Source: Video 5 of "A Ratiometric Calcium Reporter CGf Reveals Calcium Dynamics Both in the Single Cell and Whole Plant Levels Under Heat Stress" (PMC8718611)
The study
The authors made CGf, a ratiometric calcium reporter in which mCherry is fused to GCaMP6f, expressed it in Arabidopsis thaliana from the UBQ10 promoter, and used it to examine cytosolic calcium in leaves and pollen tubes under heat.

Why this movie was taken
It belongs to the pollen heat stress assay. A pollen tube germinated in vitro on agar medium is filmed; tubes were chosen for showing steady growth calcium (SGC) oscillations at the tip before heating. Green is taken to be GCaMP6f (brighter when calcium rises) and magenta mCherry (calcium-independent reference), overlaid in one panel. Both channels were recorded simultaneously on a fluorescence zoom microscope, 500 ms per frame. The stated regime is 1 min at 22°C, a 1 min ramp to 32°C, then 2 min at 32°C; the printed clock runs 00:00 to 05:00, apparently min:s, so the exact heating time in this clip is unsure. No scale bar is visible.

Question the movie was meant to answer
Does calcium signalling in the pollen tube differ before and during mild heat, and if so how, where and when?

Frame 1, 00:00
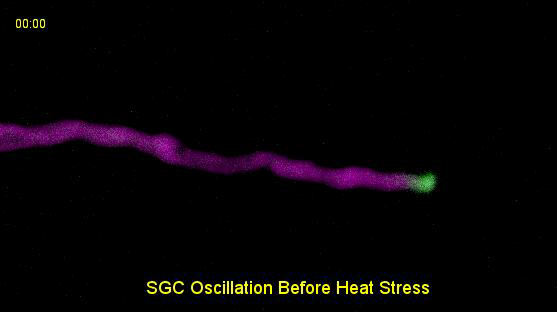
The pollen tube is a single cell that elongates only at its apex, where secretory vesicles fuse and deliver new wall and membrane; behind the apex, the shank carries organelles and vesicles forward along actin. Work on other pollen tubes shows that calcium enters through plasma-membrane channels at the tip, such as CNGCs and glutamate receptor-like channels, and is quickly removed by pumps and buffering, which keeps the rise local. Calcium there regulates actin and exocytosis. In some tubes it oscillates along with growth, but in Arabidopsis it has been found high and fairly steady during steady growth, with strong tip spikes once growth stops (PMC5853864). Here the cytosol carries CGf, so GCaMP6f reports calcium while the fused mCherry reports how much sensor is present.

At this moment, before heating, the tube holds a steep tip-focused calcium gradient: GCaMP6f dominates the apical dome and gives way to mCherry within about one or two tube widths. The shank keeps plenty of sensor but little GCaMP6f signal, so its calcium is low; its uneven mCherry probably reflects cytoplasmic thickness or focus. This polarity fits a tube primed to grow, and the bright apex may be near an oscillation peak, but one frame cannot show rhythm or growth. The experiment asks whether mild heat, to 32°C, alters this tip rhythm or raises calcium elsewhere in the tube.

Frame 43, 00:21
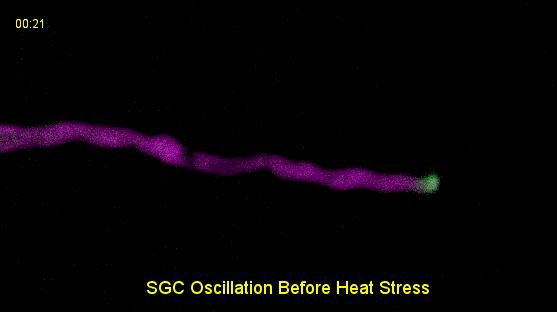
The tube keeps its tip calcium high with a quick ripple, while its shank fires two separate calcium transients well before heating. Apical GCaMP6f falls from the bright start to a low at about 7 s, then peaks near 9, 14 and 19 s and dims somewhat by 00:21, a beat of roughly 5 s. Calcium probably falls as influx slackens and pumps clear the cytosol, then rises as tip channels reopen. Even at its lows the apex stays well above the shank, so the gradient weakens without collapsing.

The shank is excitable too. GCaMP6f lights up for about two seconds at 00:08–00:09, just behind the swelling nearest the tip, and again at 00:17–00:18, inside that swelling. Both rises are strong and local, with quiet cytoplasm between them and the apex, so they probably come from local channels or stores rather than from the tip gradient.

The apex advances slowly, by about a fifth of a tube width, while the swelling behind it barely moves, which fits slow growth. Just tipward of the large shank swelling, a gap in the mCherry has opened. Cytosol there has probably been displaced by a vacuole or large organelle, although a change in focus is possible.

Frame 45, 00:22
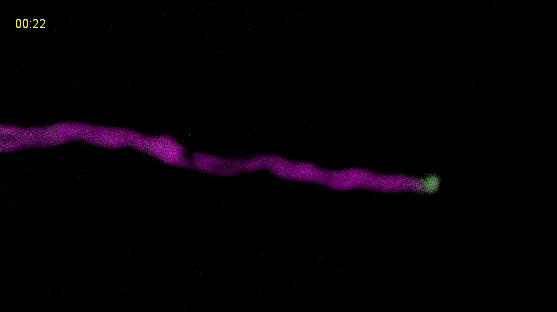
The pollen tube did not visibly change its calcium state in this second. GCaMP6f still marks a raised-calcium cap confined to the apical dome, while the shank remains low in calcium and rich in mCherry. The apex looks slightly paler, with mCherry showing through a little more, which would fit calcium easing down from the rise near 19 s. The difference is no larger than the usual ripple, though, so it does not mark a new phase of the cycle. The tip has not measurably advanced, and the mCherry-poor gap beside the large shank swelling persists, so whatever displaces cytosol there has stayed in place.

The "before heat stress" caption has gone, but that alone does not show that heating has begun. Under the stated regime the tube should still be at 22°C. The shank is quiet at this moment and the tip keeps its polarity, so this frame probably still belongs to the baseline.

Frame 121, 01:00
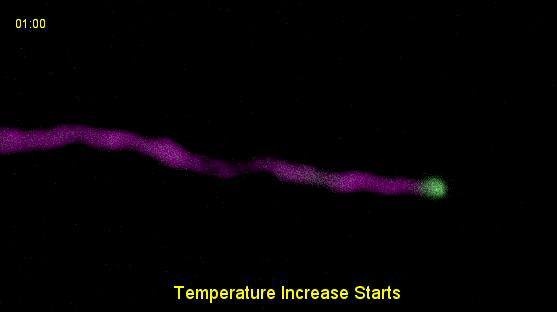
The pollen tube keeps its tip calcium rippling up to the start of heating, its apex clearly grows, and its shank source becomes active for longer. GCaMP6f in the dome peaks near 30, 37, 41, 48, 52, 56 and 60 s, so the beat of about 4–7 s continues with no fall to shank level.

The shank fires once more at 00:25, inside the swelling nearest the tip, for about a second. It then switches on abruptly at 00:46, just behind that swelling and about nine tube widths from the apex, flares again at 50 and 55 s, and has nearly faded by now. Low-calcium cytoplasm separates it from the tip, so these rises probably arise locally, through shank channels or internal stores. Since they precede the heating caption, heat cannot be assumed to cause later shank signals, and more than one place can fire.

The apex has advanced by roughly half a tube width since 00:22 while the nearest swelling stayed put, so this is elongation rather than drift. The mCherry-poor gap beside the large swelling has moved somewhat tipward and become shallower, and the dimmest stretch lies further tipward still, probably as cytoplasm and vacuole shift.

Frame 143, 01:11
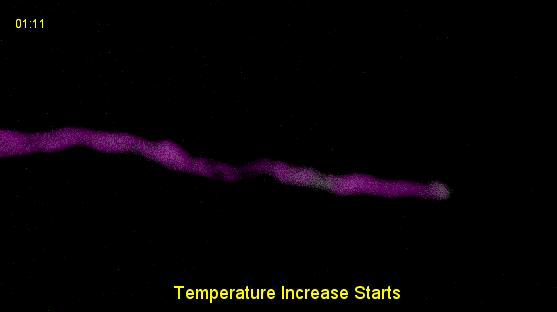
The pollen tube fires a strong local calcium transient in its shank, and its tip calcium now drops almost to shank level for the first time. At the site of the 46 s rise, just behind the swelling nearest the tip, GCaMP6f brightens from 01:01–01:02, is strongest and widest at 01:04–01:06, reaching into the swelling and rearward, then fades to a faint remnant by 01:11. Recurrence at the same place suggests local entry or store release that spreads briefly before pumps clear it. Low-calcium cytoplasm still separates it from the apex, so no wave visibly links them.

Apical GCaMP6f falls steeply from 01:02, is almost at shank level at 01:04–01:05, peaks again near 01:08 and is low at 01:11. The ripple before heating never went this low, so the swings have deepened and the gap between peaks is now about 8 s. The shank peak meets the tip low, but one coincidence cannot show coupling.

An even ramp would have warmed the tube by under 1°C at 01:04, so heat is not clearly the trigger. From about 01:06 the whole tube begins to shift, probably as the warming stage or medium moves, and this hides any small growth.

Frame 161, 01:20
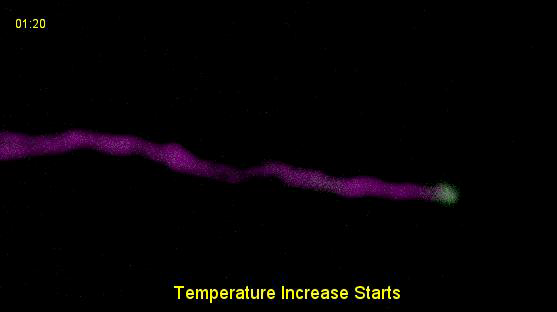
The pollen tube keeps both calcium sites active, and the shank site now fires repeatedly without staying in step with the tip. Apical GCaMP6f is almost at shank level at 01:12, surges to a strong peak by 01:14, sinks to a low by 01:17 and is high again by 01:19–01:20. With the 01:08 peak, this gives a cycle near 6 s. The rise within about two seconds suggests near-synchronous opening of tip channels, followed by pumping and buffering.

Just behind the swelling nearest the tip, the shank peaks at 01:13, about a second before the apex, and is still bright as the apex peaks. It fades, brightens more weakly at 01:17 during an apical low, and is nearly quiet at 01:20. This weakens the earlier hint that shank peaks match tip lows, and fits a separate, excitable local source.

An even ramp would give only about 2–3°C of warming here. More frequent shank firing could be an early heat effect, but the site was active beforehand. Any growth is too small to separate from the shift of the whole tube.

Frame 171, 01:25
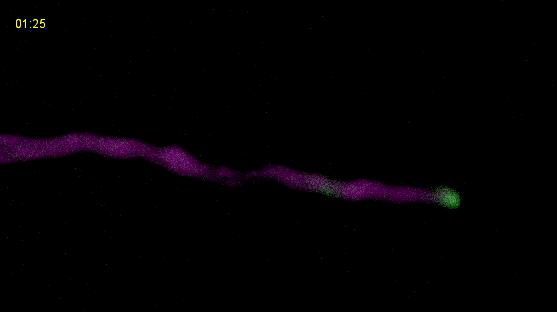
The pollen tube fires its shank calcium source twice more in about five seconds, while the apex dips and climbs again. Shank GCaMP6f builds from 01:21 to a clear rise at 01:22, weakens by 01:24 and is bright again at 01:25, always just behind the swelling nearest the tip. Both rises are strongest along one flank of the tube. That points to a cortical source, probably plasma-membrane channels or nearby stores, though a vacuole crowding the cytosol to one side could also explain it.

Apical GCaMP6f eases at 01:21–01:22, then strengthens to a bright cap at 01:25, keeping the cycle near 5–6 s. This dip is shallower than those at 01:12 and 01:17, but one cycle is not a trend. The shank fires once during the apical dip and once with the apical rise, again suggesting separate control.

An even ramp would give about 4°C of warming, so frequent shank firing may be heat-promoted, but this remains unproven. Growth is still inseparable from drift.

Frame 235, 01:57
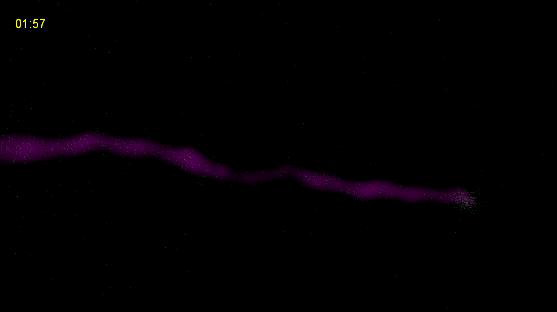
The pollen tube first holds its tip calcium high without a break, then switches to on-off firing partway up the ramp. Apical GCaMP6f stays strong from 01:25 to about 01:38, rippling every 4–7 s, then collapses within about three seconds. From 01:40 the apex sits mostly near shank level, broken by brief rises at 01:46 and 01:54–01:55. Tip influx therefore seems to go from nearly continuous to isolated bursts, on an even ramp at about 28–29°C.

The shank is quiet for most of the plateau and fires with the apex at 01:37–01:38. It then fires while the apex is low: diffusely through the swelling nearest the tip at 01:41, and compactly just behind it at 01:50 and 01:52. The sites may be weakly coupled or compete for something shared, but the joint firing at 01:38 argues against a strict exchange.

Once the shift of the whole tube is taken out, the apex still gains about a quarter to half of a tube width, stopping around 01:45–01:50, and the growing end has turned toward one flank. By 01:57 the apex is only modestly above the shank. mCherry has also dimmed and blurred, so defocus may exaggerate that last fall. No tube-wide calcium rise appears.

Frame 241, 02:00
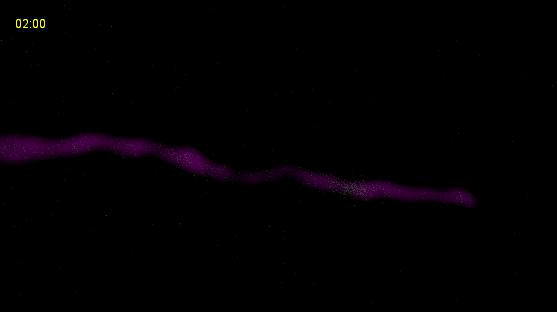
The pollen tube swaps its active calcium site again: the apex switches off and the shank source then fires weakly. Apical GCaMP6f wanes from 01:57 to 01:58 and is down at shank level by 01:59. By then calcium is rising just behind the swelling nearest the tip, and by 02:00 the rise has spread a little along the tube, into the swelling and rearward. mCherry changes little at the apex meanwhile, so this fall is a real loss of calcium rather than defocus.

The shank has now fired during apical lows at 01:41, 01:50, 01:52 and here, which strengthens the case for alternation, although both sites were bright at 01:38. The stretch between the sites stays low in calcium, so no visible wave carries the signal back; a shared electrical or ionic influence is possible but a guess.

On an even ramp the tube would just have reached 32°C. The tip gradient is momentarily absent, but similar lows have recurred since 01:40, so this is probably a trough rather than lasting loss of polarity. No growth is resolved.

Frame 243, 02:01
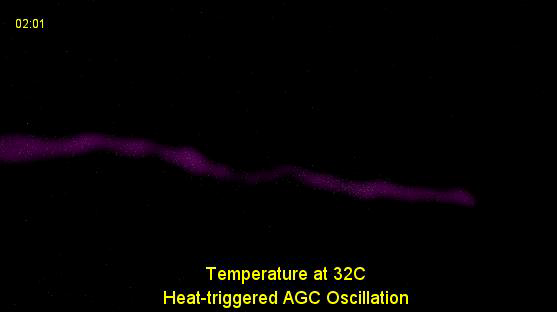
The pollen tube's shank calcium rise collapses within about a second, leaving both active sites quiet together. GCaMP6f just behind the swelling nearest the tip drops to a faint remnant while mCherry there changes little, so calcium is probably being pumped out or taken into stores as influx or release stops. The apex stays at shank level, which means its low has now lasted about two seconds. The shank rise was therefore brief and local, and it neither reached the tip nor immediately restarted it.

The caption now places the tube at 32°C and calls what follows heat-triggered AGC oscillation. It contrasts with SGC, so AGC may stand for an arrested-growth pattern, though that reading is a guess. This frame alone cannot show such a switch: a joint low could simply be a gap between two rhythms, and shank firing was already present before heating. The apex has not advanced measurably, but one second is too short to show arrest.

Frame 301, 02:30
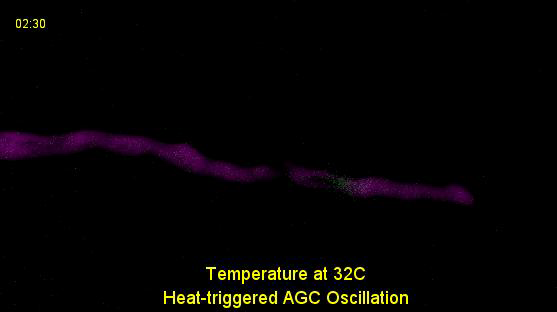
The heated pollen tube can still rebuild its tip calcium gradient, but only in isolated bursts. Apical GCaMP6f peaks at 02:05, 02:13 and 02:24, each lasting only a few seconds, and sits at shank level for most of the time between. The peaks come 8–11 s apart, against about 5 s before heating, and the lows are far deeper.

The shank fires in the tip's silent periods. The source just behind the nearest swelling brightens at 02:09, fires strongly at 02:11 and again at 02:29–02:30, with a weak diffuse rise at 02:20–02:21. At 02:27 a different place lights up compactly, tipward of that swelling and about five tube widths behind the apex, so the shank holds more than one excitable site here. At 02:16 both ends of the exchange are quiet, so one site's silence does not by itself switch on the other.

The apex shows no net advance in 29 s relative to the shank, so growth has stopped or become very slow. Inside the tube, the mCherry-poor gap moves tipward by about three tube widths, probably a vacuole carried with the cytoplasm, so internal transport continues.

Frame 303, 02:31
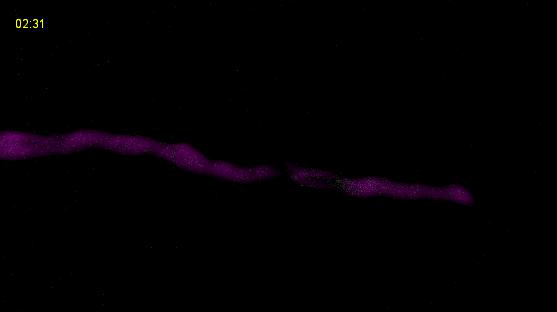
The pollen tube's shank calcium rise is ending, while its apex remains switched off. GCaMP6f just behind the swelling nearest the tip falls within a second from a compact patch to a faint remnant, with sparse signal into the swelling. As after 02:00, pumps and buffering probably clear the calcium once influx or store release stops. The apex stays near shank level, so both sites are again almost quiet together, and shank decay does not immediately restart the tip.

Beside the source, the cytosol splits into two thin mCherry strands around a sensor-poor core that looks slightly more open than a second ago. This probably reflects a vacuole pressing cytoplasm against the cell edge, which could help confine the signal there. The apex has not advanced measurably, but one second cannot test arrest. The caption has gone, yet the stated regime still puts the tube at 32°C.

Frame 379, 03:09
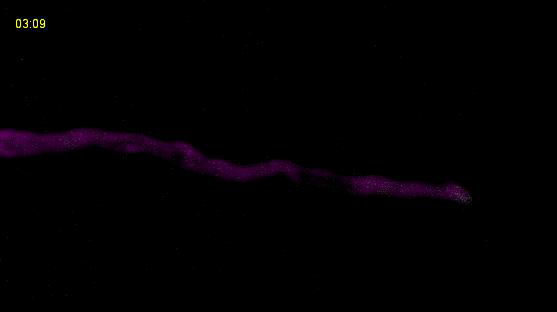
The pollen tube keeps building full tip calcium gradients in the heat but does not elongate. Apical GCaMP6f peaks at 02:38, 02:50 and 03:01, each lasting a few seconds and followed by a return to shank level, so the tip now spikes about every 11–12 s, sparser than earlier. Over 38 s the apex gains nothing, strengthening the case for arrest. Tip calcium cycling thus persists without growth, probably because influx continues while exocytosis or wall yielding no longer keeps pace. In other Arabidopsis tubes, arrest likewise brings strong tip spikes, about 17 s apart (PMC5853864).

The shank fires clearly at 03:07, while the apex is off: GCaMP6f brightens over a few tube widths tipward of the nearest swelling, then fades within two to three seconds. The older source behind that swelling gives a last small rise at 02:34 and then only faint signal. Its cytosol is losing sensor, with mCherry there thinning to a strand, so weak rises may be hidden. Further back, the gap is carried on tipward and cytoplasm splits around sensor-poor cores, probably vacuoles, so internal movement continues.

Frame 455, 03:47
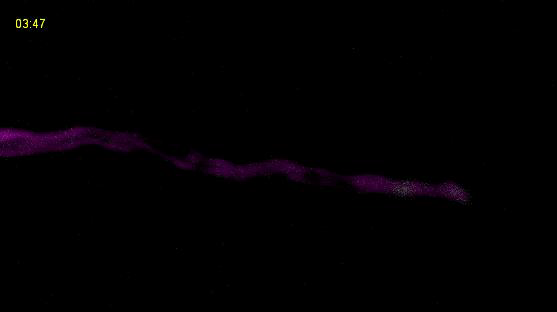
The arrested pollen tube keeps spiking at its tip, and a shank site closer to the apex takes over from the old one. Apical GCaMP6f peaks near 03:15, 03:30 and 03:44, with a smaller shoulder at 03:11, and falls toward shank level between them. The interval is now about 14–15 s, so the weak signals at 03:34 and 03:40 are simply troughs.

The shank fires weakly at 03:22 and is brightening compactly at 03:47, each time with the apex low, in keeping with the alternation. Both rises sit about five tube widths behind the apex, tipward of the nearest swelling and within the sensor-rich stretch, close to where calcium rose at 02:27. The old source behind the swelling has been silent since 02:34, although cytosol loss there could hide it. The tip still has not advanced.

Further back, a sensor-poor core opens within the cytoplasm from about 03:22, leaving two side strands and finally one oblique strand. An enlarging or moving vacuole probably displaces the cytosol there, though focus or local protoplast shrinkage could contribute. Calcium stays low beside it, so no shank firing marks this reorganisation.

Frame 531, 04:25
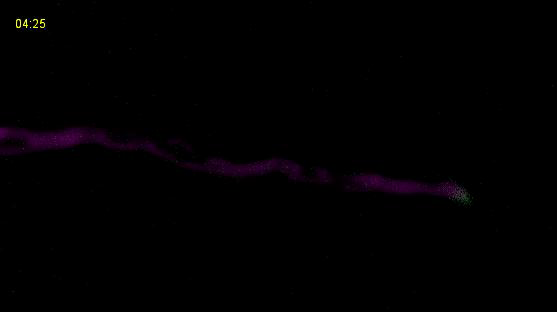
The heated pollen tube keeps switching between tip and shank calcium rises, and its tip bursts last longer. The shank rise begun at 03:47 peaks at 03:48 and fades by about 03:51. Apical GCaMP6f then stays raised from 03:53 to 04:02, wanes, and is raised again from 04:11 to 04:16; now it is climbing once more at the extreme tip. The peaks still come roughly 13–16 s apart, but each burst now lasts about 6–10 s, so the tip spends more of the cycle with a gradient.

The shank fires between those two bursts, from 04:03 to 04:08, starting as the apex wanes and lasting through its low. This supports alternation. The rise sits about seven tube widths behind the apex and two behind the 03:47 site, so the excitable region probably spans several sites. Quiet cytoplasm separates it from the apex.

The tip gains no clear length, so strong apical calcium still does not restore growth. Further back, cytoplasm thins to strands and a sensor-poor core reopens, probably as vacuoles move or enlarge. mCherry dims along the tube too, which bleaching or defocus could explain.

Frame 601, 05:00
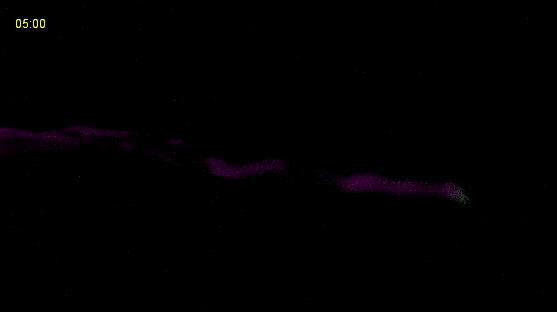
The heated, arrested pollen tube fires two shank calcium sites almost together while its apex is off, then returns to a long spell of high tip calcium. After an apical burst at 04:26–04:28, GCaMP6f rises at 04:35 about five tube widths behind the apex, and a second later also about eight widths behind it. The first lies at the 03:47 site; the second is about a tube width behind the 04:06 site. The nearer site leading by about a second could mean a shared trigger or rearward spread, which two patches cannot distinguish. A dimmer stretch still separates them from the tip.

From 04:38 the apex rises and stays raised for about 20 s, rippling every 4–6 s, before weakening at 04:59–05:00. This resembles its behaviour before heating, yet the tip gains no length, so tip calcium and growth remain uncoupled. At 04:55 a small rise appears far back in the shank beside a sensor-poor stretch while the tip is high, so alternation is not absolute.

Behind the apical stretch, mCherry is lost between islands of cytosol and thins further back, probably through vacuole expansion, though bleaching or defocus may contribute. No tube-wide calcium rise appears; without an unheated tube, heat is not proven to cause the arrest.

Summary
The pollen tube is one cell that grows at its apex, where, in other pollen tubes, calcium entering through tip channels helps guide actin and vesicle fusion. Before heating, GCaMP6f shows a tip-focused gradient that ripples about every 5 s and never falls to shank level. The apex grows by about two thirds to three quarters of a tube width in the first minute.

Separate shank rises occur before heating (00:08, 00:17, 00:25, 00:46–00:56), at more than one place around the swelling nearest the tip. A very strong one at 01:04–01:06 meets the first near-complete tip low. The tip recovers, holds a high plateau from 01:25 to 01:38, then switches to isolated bursts.

From 01:40 the apex is on and off: peaks come 8–16 s apart until about 04:27, without elongation, and most shank rises fall in the lows (01:52, 02:11, 02:29, 03:07, 03:48, 04:06, 04:36). From 04:38 the tip stays raised for about 20 s, still without growth. Cytosol meanwhile breaks into strands and islands, probably around enlarging or moving vacuoles. Calcium never visibly rises along the whole tube.

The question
Yes, in this tube, but heat is not proven as the cause. Tip calcium goes from a continuous ripple every 4–7 s to separate bursts, about 9 s apart at first and 11–16 s later. The apex is never near shank level before heating, but is so for over half the time between 01:40 and 03:20, and for roughly a third of it afterwards. Growth continues into the ramp and stops around 01:45–01:50, close to this switch. Shank firing is most frequent from 01:01 to 01:27, yet it began by 00:08, so it is not heat-specific. The fading mCherry signal makes ratios late in the movie less certain.

The study's other movies add caution. A second heated tube also switched, but differently: its tip signal fell to shank level at about 01:58 and did not return, with few shank rises. In a long movie without heating captions, a tube that slowed almost to a stop also developed deep on-off tip swings and local shank rises. Spiking after arrest is known in unheated Arabidopsis tubes too, about every 17 s (PMC5853864). Heat may therefore act by pushing the tube into a general arrested-growth state.

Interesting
1. The shank and tip often take turns. After about 02:05, shank rises fall in apical lows more often than expected when one record is shifted in time against the other (about 1 in 200 shifts match it). Before heating they did not clearly alternate, and both were bright at 01:14, 01:25 and 01:38. A membrane-potential change or competition for something shared could link them. Confidence is moderate, from one tube. Record membrane potential and the calcium ratio together in many tubes, with and without heat.

2. Shank calcium rises recur at a few places, some strongest along one flank (01:22–01:25), and their position moves from about nine or ten tube widths behind the apex to about five to eight. This suggests local plasma-membrane channels or stores. I am confident they are local, but not about the source. Block calcium entry with lanthanum or gadolinium, image an ER or vacuolar calcium sensor, and test channel mutants.

3. Cytosol is replaced by sensor-poor spaces; one gap travels tipward by about three tube widths from 02:01 to 02:30, and the loss is extensive by 05:00. Vacuoles may be expanding or advancing as growth fails. Confidence is moderate, because bleaching and defocus contribute to the dimming, and vacuole-like spaces also occur in the tubes without heating captions. Image a tonoplast marker in z-stacks, with a plasma-membrane marker to test for protoplast shrinkage, in heated and unheated tubes.

